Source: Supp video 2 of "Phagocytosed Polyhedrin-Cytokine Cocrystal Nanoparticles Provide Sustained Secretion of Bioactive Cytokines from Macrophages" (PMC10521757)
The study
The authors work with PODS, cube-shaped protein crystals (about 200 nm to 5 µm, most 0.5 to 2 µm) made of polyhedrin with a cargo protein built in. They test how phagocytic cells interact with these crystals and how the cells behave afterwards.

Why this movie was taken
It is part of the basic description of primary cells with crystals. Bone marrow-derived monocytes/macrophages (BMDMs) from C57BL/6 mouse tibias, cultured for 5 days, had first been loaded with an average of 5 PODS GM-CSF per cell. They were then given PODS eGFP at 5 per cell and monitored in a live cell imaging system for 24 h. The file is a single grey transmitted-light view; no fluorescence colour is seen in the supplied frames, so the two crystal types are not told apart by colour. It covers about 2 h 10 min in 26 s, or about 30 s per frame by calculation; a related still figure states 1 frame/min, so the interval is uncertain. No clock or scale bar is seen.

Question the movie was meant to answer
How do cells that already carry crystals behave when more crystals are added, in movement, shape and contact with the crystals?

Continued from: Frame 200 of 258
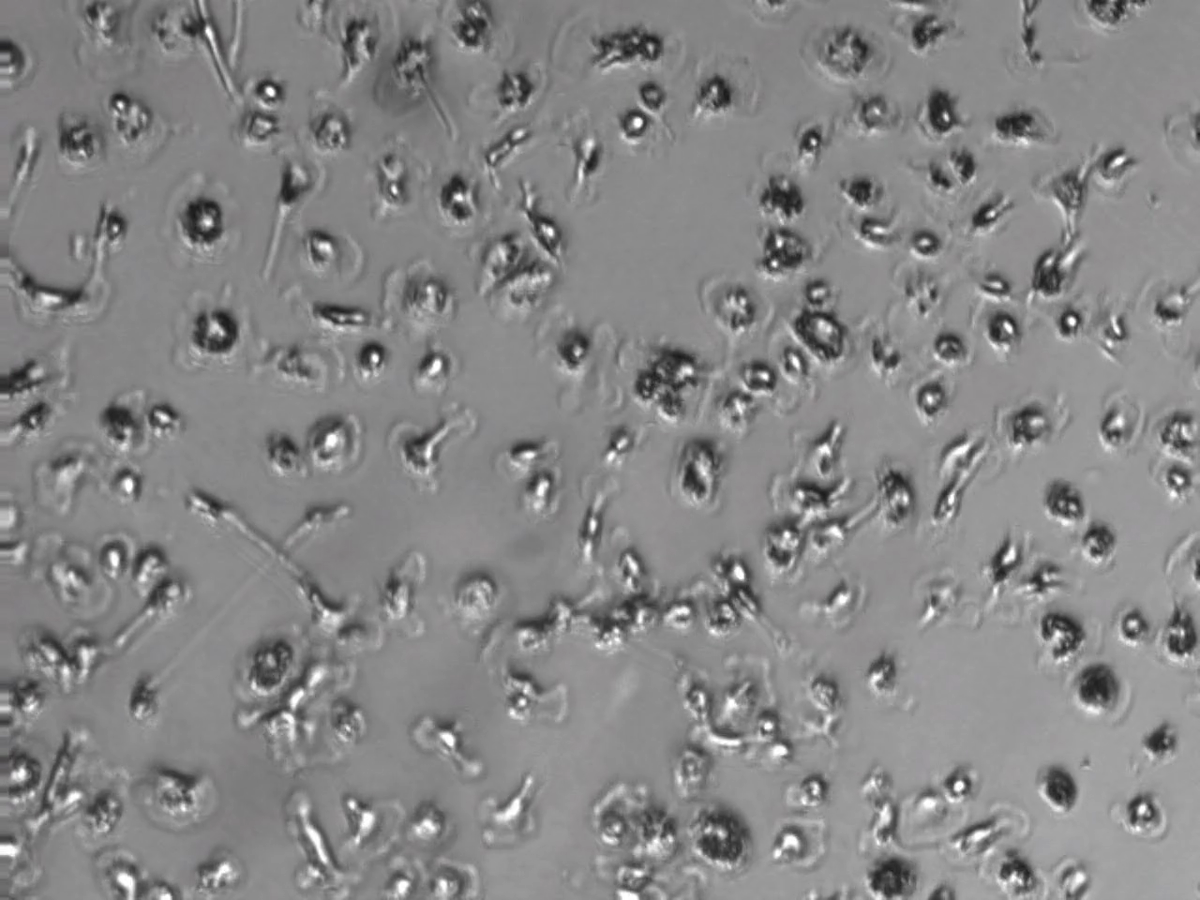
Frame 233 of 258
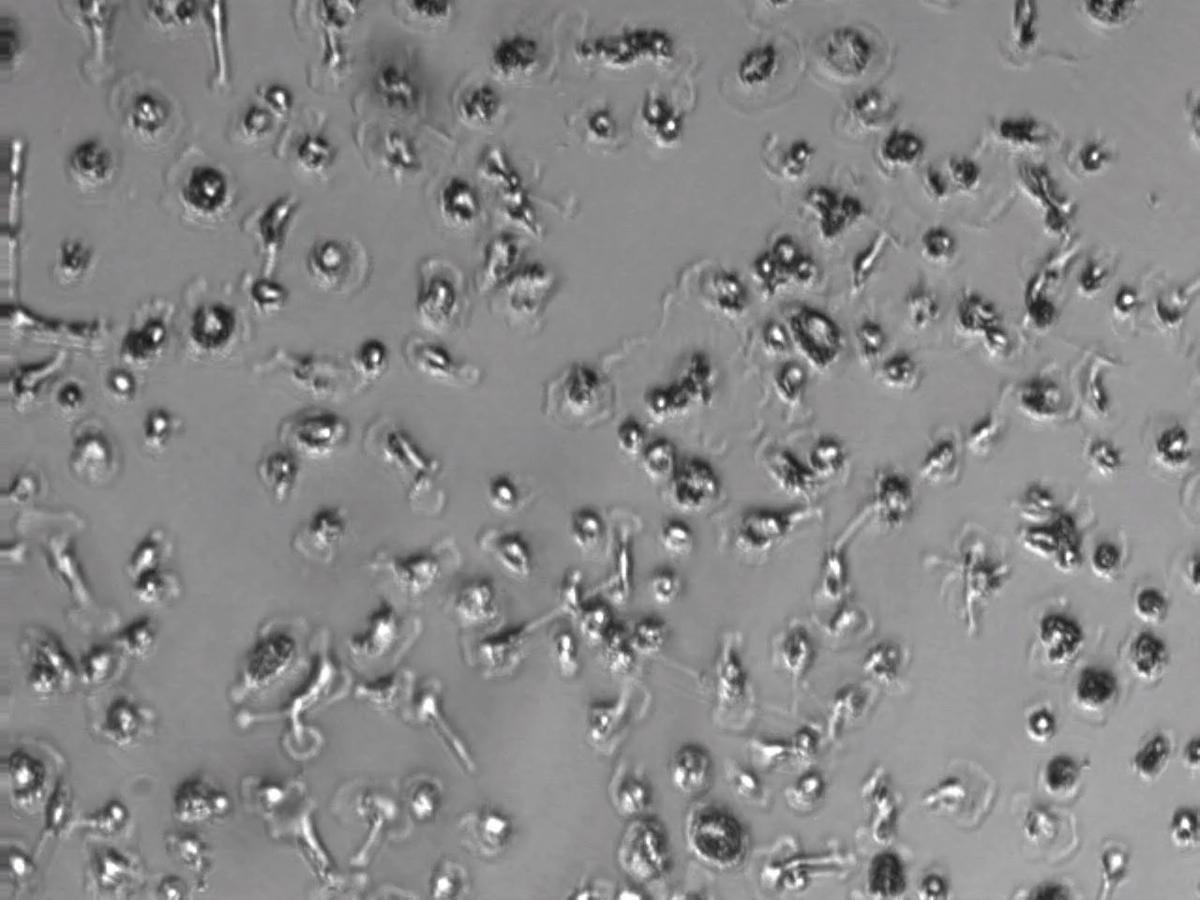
The macrophages are forming broader protrusions, and one is collecting the last clear pair of free bodies. The rod-like cell advanced its dense end onto the pair, which now lay almost touching, then lost its long tether and drew its body up over them. By the end it had moved on and no separate bodies were left behind. As with the earlier pair, that favours uptake or firm attachment, though entry into the cell is not resolved.

Beside the central granular cluster, a cell pushed out a very thin, scalloped sheet of lamella that remains partly spread, while the cluster itself loosened. Actin growth probably advances this sheet ahead of the dense, slower cell body. Farther toward the edge of the culture, a small granular cell with fine spikes moved across a narrow, elongated one in the last 3 to 6 minutes; together they look like one branched cell.

Contacts last unequally. A tether between a loaded cell and a small neighbour persisted throughout, swinging as the neighbour shifted, whereas another link between two granular cells parted near mid-interval.

Small cells pressed along the nearly stationary ring-like cell, and one laid a process against it, without visible transfer. The darkest round cells mostly stay put; I cannot tell whether heavy cargo or poor health explains this.

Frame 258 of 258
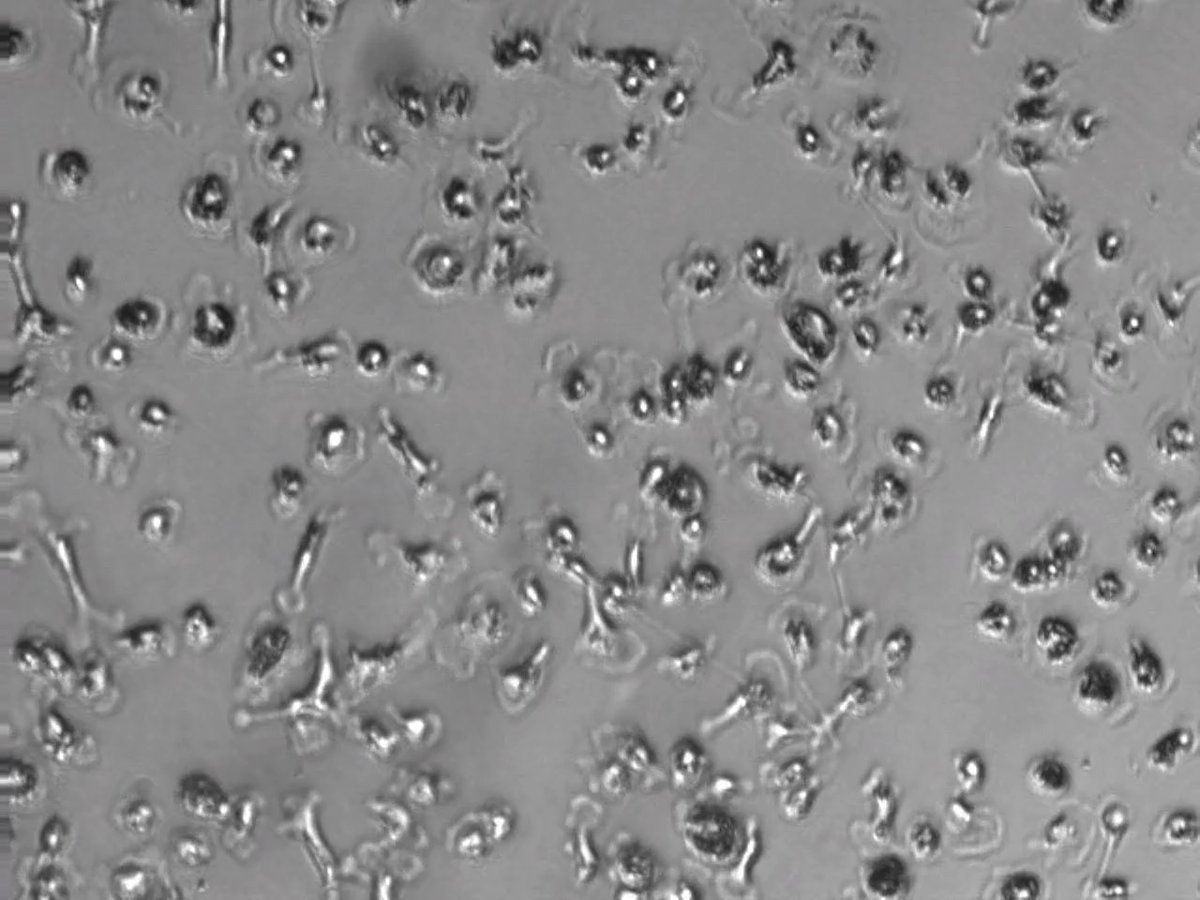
The macrophages end the movie still trading one shape for another, but they travel less than they did at the start: a cell's typical displacement over ten frames has fallen by about a third, gradually across the whole recording. Growing cargo, adhesion strengthening, fading disturbance from the crystal addition, or cooling and light exposure could each explain this.

The small cell tethered to a loaded neighbour held its position for most of the interval. In the last 4 to 8 minutes its body slid up the tether to that neighbour, leaving a thin tail behind, so the tether probably served as an anchored front along which myosin hauled the body.

The two overlapping cells separated within about 3 to 5 minutes. The granular one rounded up and moved off, while the narrow one contracted into a crescent and then rounded beside the neighbouring granular cells, which had loosened into a row. A loaded cell with a round skirt of lamella became angular and polarised, and a thin sheet beside another pair spread, then partly withdrew.

The ring-like cell kept small neighbours at its side, and the darkest round cells changed little. Cargo-laden cells evidently can remain mobile and sociable. Few free bodies are left, but entry into a cell and transfer between cells are never resolved.

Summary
Primary macrophages and their precursors crawl, probably by pushing actin-driven lamellae forward, anchoring them and pulling the body along with myosin, and they clear small dark bodies from the dish as they go. Over about 2 h 10 min (4 h 18 min at 1 frame/min), the population stayed active but gradually slowed: typical displacement over ten frames fell by about a third. From 0 to about 29 min (57), isolated free bodies fell from about two dozen to about five, as cells reached some of them and others drifted or settled. From about 27 to 35 min (53 to 69), a thin arm held one body and then pulled back, leaving bare dish. A pair was covered by about 63 min (126) and gone when the cell moved off by 80 (159). A second pair was drawn together by about 100 min (199) and covered soon after, with no separate bodies left by 120 (239). Meanwhile cells drew out long tethers, held them and released them, usually faster than they built them. Some contacts broke quickly; one tether between a small cell and a loaded neighbour lasted from about 40 min (79) to the end. The ring-like cell barely moved.

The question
The movie answers it partly. Granule-packed cells, probably crystal-laden, can still crawl, spread, retract and contact neighbours. Behaviour varies: many loaded cells travel less than small ones. Cells reach, cover and carry away free bodies in several cases that can be followed from start to finish, which fits phagocytosis; microglia also internalise GFP-carrying crystals within 24 h (PMC11122724). Without fluorescence, entry into the cell is not proven, crystals cannot be told from debris, nor first load from second. The companion movie of cells given only the GM-CSF crystals shows no slowing over about 4 h 20 min, but neither movie has unloaded cells, so slowing cannot be blamed on the added crystals.

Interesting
First, loaded and small cells both hold long tethers and then lose most of their length within a minute or two. This could be tension building until an adhesion fails. I am confident of the pattern, less of the mechanism. Imaging LifeAct and paxillin, with and without blebbistatin, would test it, with unloaded cells to show whether cargo matters.

Second, the darkest round cells move little, yet one of them spread a thin lamella and crept about one and a half body widths over the movie. Overfilling, poor health and weak attachment remain possible for the others, but opacity alone does not mark a dead cell. Counting fluorescent crystals per cell alongside a viability dye and tracking speed would separate load from health.

Third, the gradual slowing runs alongside the loss of free bodies. Rising cargo is one explanation; fading disturbance from the crystal addition, cooling and light exposure are others, and confidence in cause is low. Parallel wells given medium alone, empty crystals or eGFP crystals, filmed together, would separate them. Labelling the two cargoes separately would show which bodies are taken up and whether any pass between cells.

